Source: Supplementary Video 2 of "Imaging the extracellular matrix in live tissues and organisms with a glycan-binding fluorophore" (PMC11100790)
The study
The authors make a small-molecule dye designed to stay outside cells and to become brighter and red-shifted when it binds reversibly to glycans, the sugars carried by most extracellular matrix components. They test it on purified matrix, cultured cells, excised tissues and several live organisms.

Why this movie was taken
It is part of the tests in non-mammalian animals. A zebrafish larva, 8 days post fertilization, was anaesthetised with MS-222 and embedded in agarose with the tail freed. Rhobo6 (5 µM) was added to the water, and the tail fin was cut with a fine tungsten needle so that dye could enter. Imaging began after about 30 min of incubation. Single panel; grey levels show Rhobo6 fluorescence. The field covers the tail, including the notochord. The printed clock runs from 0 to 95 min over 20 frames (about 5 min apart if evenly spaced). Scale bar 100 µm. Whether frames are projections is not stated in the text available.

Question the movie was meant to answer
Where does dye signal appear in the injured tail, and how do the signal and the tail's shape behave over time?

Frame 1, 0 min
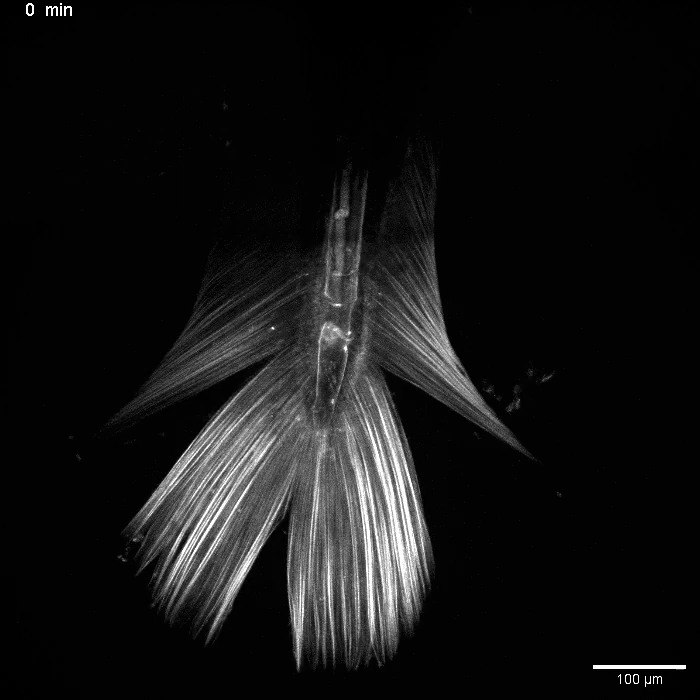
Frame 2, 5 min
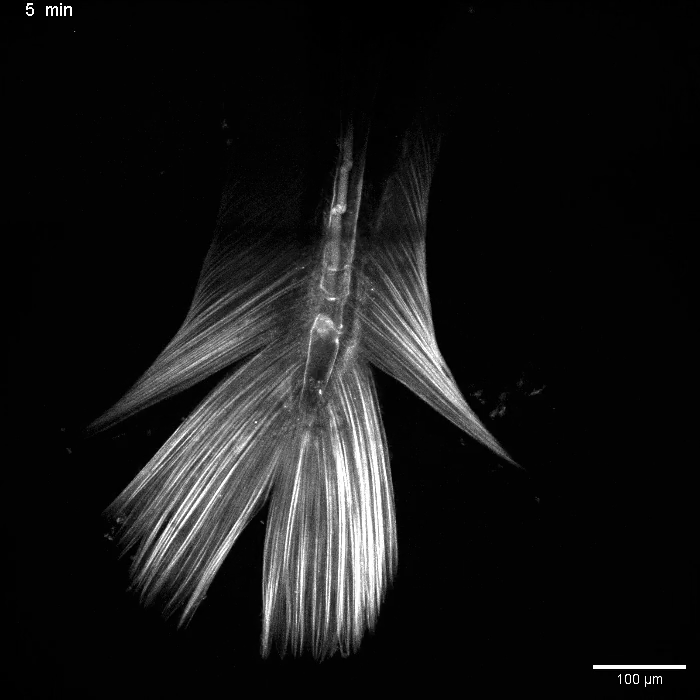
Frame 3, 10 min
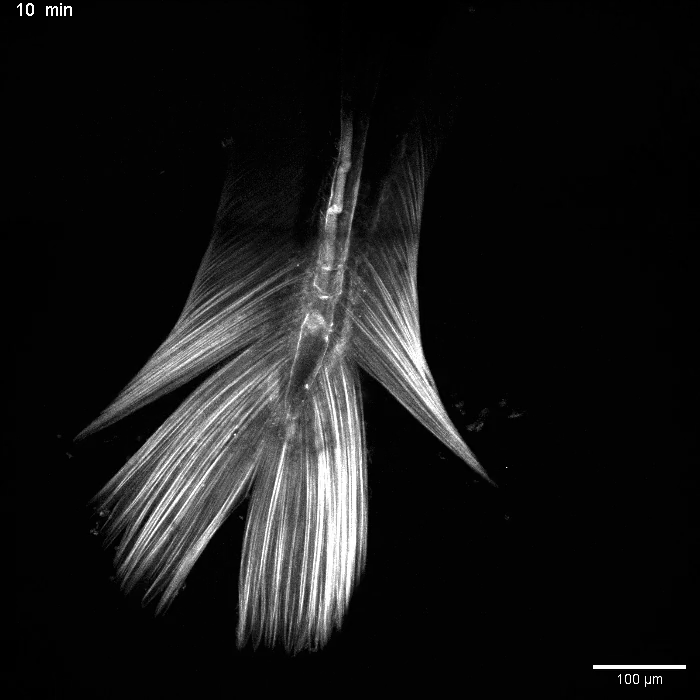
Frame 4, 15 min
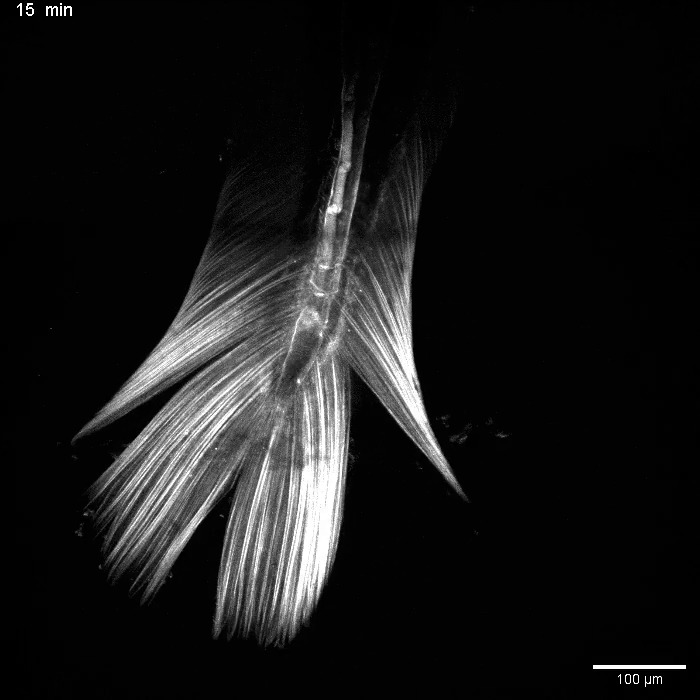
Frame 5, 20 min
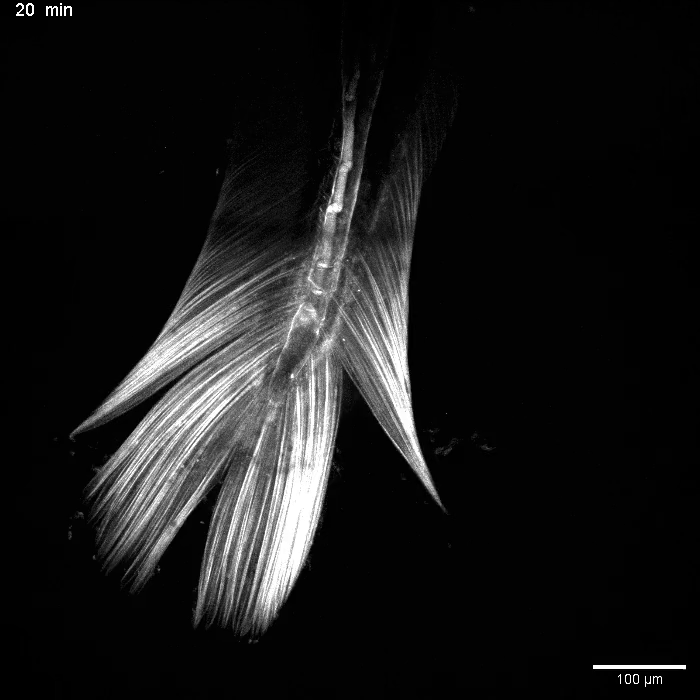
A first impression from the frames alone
The notochord slims and dents as the tail bends, then refills from the trunkward side as it straightens. Seen: the labelled outline narrows from about 33 to 25 µm while the tail curls. Its inner wall kinks against the internal strand, then smooths outward to about 43-45 µm, trunkward stretch first, as the tail unbends. Known: the intact notochord is a pressurised hydrostatic rod. Inference: injury may depressurise the rod and let it buckle. Within about an hour, fluid or cells supplied from the intact trunk, osmotic swelling or sealing of the break could restore its pressure. The final width exceeds the starting width, so the first frame may already show a partly collapsed rod. Tail roll, focal depth or muscle-driven bending could mimic the change.

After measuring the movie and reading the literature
Dented notochord widens again from trunk to tail
In the one injured zebrafish larva filmed, the stiff rod in the tail caved in on one side to about half its final width and then widened again, trunk end first, over about half an hour; what caused the collapse and recovery was not tested.

What could not be tested comes first. This is one event in one larva, with no z data, no uninjured control and no measure of pressure or muscle activity; none of the three other movies shows zebrafish. The shape change is seen. Its cause is not.

A larval notochord is a pressurised rod, so its outline should resist denting. Here it does not. The dye labels both walls and a knotted strand inside. With the knots as landmarks, the rod is about 33 µm wide at 0 min where dye is present, and 25-26 µm by 15-25 min, when the wall on the inside of the bend lies against the strand. It then widens to 45-49 µm. The first reader's numbers are right.

Recovery runs from trunk to tail. Width reaches half-recovery in strict order at seven positions along this rod, from 31 to 53.5 min, a front of about 5 µm/min.

Does widening lead straightening? The tests disagree. At 7 of 7 positions, width recovers 11-16 min before local outer-wall angle, and the rod is 12-20 µm wider during straightening than at a near-matched angle during bending. A simple elastic squeeze therefore fails. But local curvature, a noisier measure, relaxes before width at 6 of 7 positions, and angle recovers as a front of similar speed. A load that is released, followed by slow re-expansion, fits these results nearly as well. A second width measure, by threshold, failed and adds nothing.

Roll and focus are poor explanations: knot spacing, strand calibre and fin width stay nearly constant after the first 10-15 min, and one frame holds both a wide and a narrow stretch. Whether frames are projections is not stated in the text available.

Pressure loss near the wound is my best reading, at 0.45. It fits reports of asymmetric deformation when notochord pressure is thought to be low. Against it, the authors mark three fin nicks only, and fin or tip cuts are reported to miss the notochord. The gap near the tip may be normal anatomy.

The source paper prints four of these time points without comment on notochord shape. The nearest paper, PMC6167316, reports trunk shortening and extrusion of notochord cells after tail excision. What remains as new is a reversible dent that recovers in trunk-to-tail order within about an hour, in one animal. Z-stacks, notochord puncture beside fin-only cuts, and full paralysis would decide the cause.

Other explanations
1. External load: fin-wound contraction or tonic muscle contraction squeezes the rod; slow (viscoelastic) re-expansion follows release. For: slimming coincides with bending; the dent is on the concave side; outer-wall curvature relaxes before width at 6 of 7 positions; angle recovery sweeps tailward at a similar speed. Against: a purely elastic, instantaneous response fails, because width differs by 12-20 µm at near-matched angle (7 of 7). A delayed response or progressively relaxing muscle is not excluded. About 0.4.
2. Tail roll or twist. Against: fins stay face-on with stable width after 10 min; knot spacing constant; a round rod does not halve its projected width by rolling; the change travels along the rod. About 0.05.
3. Focus or an off-centre optical section. Against: strand calibre is constant; one frame holds a stretch near 50 µm and one near 26 µm joined by a curved wall. Not settled, since projection is not stated in the text available and there is no z data. About 0.07.
4. Tracking or dye-front artefact. Against: the dent is visible by eye; the dye front moves trunkward, opposite to the recovery. The threshold cross-check failed, so it gives no independent support. About 0.03.
5. Osmotic uptake from fresh water: a possible source of fluid within the best explanation, but entry at the wound would be expected to refill the tail end first; intact-vacuole swelling remains possible. About 0.1 as the main driver (overlaps the best explanation).

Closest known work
Nearest: PMC6167316 (opened). After tail excision the trunk shortens (mean 4.4% by 2 h), proposed to raise notochord pressure and expel notochord cells within minutes. Same: rapid mechanical response of the larval notochord to tail injury. Differs: extrusion from an open end; no denting and re-widening in the passages read.
PMC5811212 (opened): needle injury, then sheath cells form a stopper by about 72 h, 'possibly to prevent further loss of notochord turgor pressure'. Slower; no width recovery within an hour in the passages read.
PMC6309551 (opened): amputations at fin or notochord tip do not include notochord tissue; bears against an assumed breach here.
PMC7012607 (opened): vacuole loss, inferred lower pressure, asymmetric deformation over days.
PMC8327291 (opened): expanding anterior notochord pushes cells tailward in embryos.
PMC12074998 (opened): published version, no analysis of this.
What is left as new: in one larva, a reversible one-sided dent that recovers within about an hour in trunk-to-tail order.

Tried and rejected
- My earlier claim that the rod refills before the tail straightens: narrowed. It holds for local outer-wall angle (7 of 7 positions) but not for local curvature (6 of 7 earlier than width).
- Fixed-row widths replaced by tissue-registered widths, because the tail shifts.
- Tracker-free threshold width: failed, merges with tissue beside the rod.
- Static debris as a drift reference: failed, debris fades.
- Wall thickness as a focus gauge: too noisy.
- K1 template tracking in frames 1-2: correlations 0.24 and 0.43; frame-1 K1 was set from K2.
- Frame-1 strand calibre at K1.5: no dye there.
- Ten literature searches, open-access only; the caveolae search returned nothing relevant.
- Tests that cannot be run here: z cross-section, uninjured control, notochord-only puncture, full paralysis, replicate larvae.

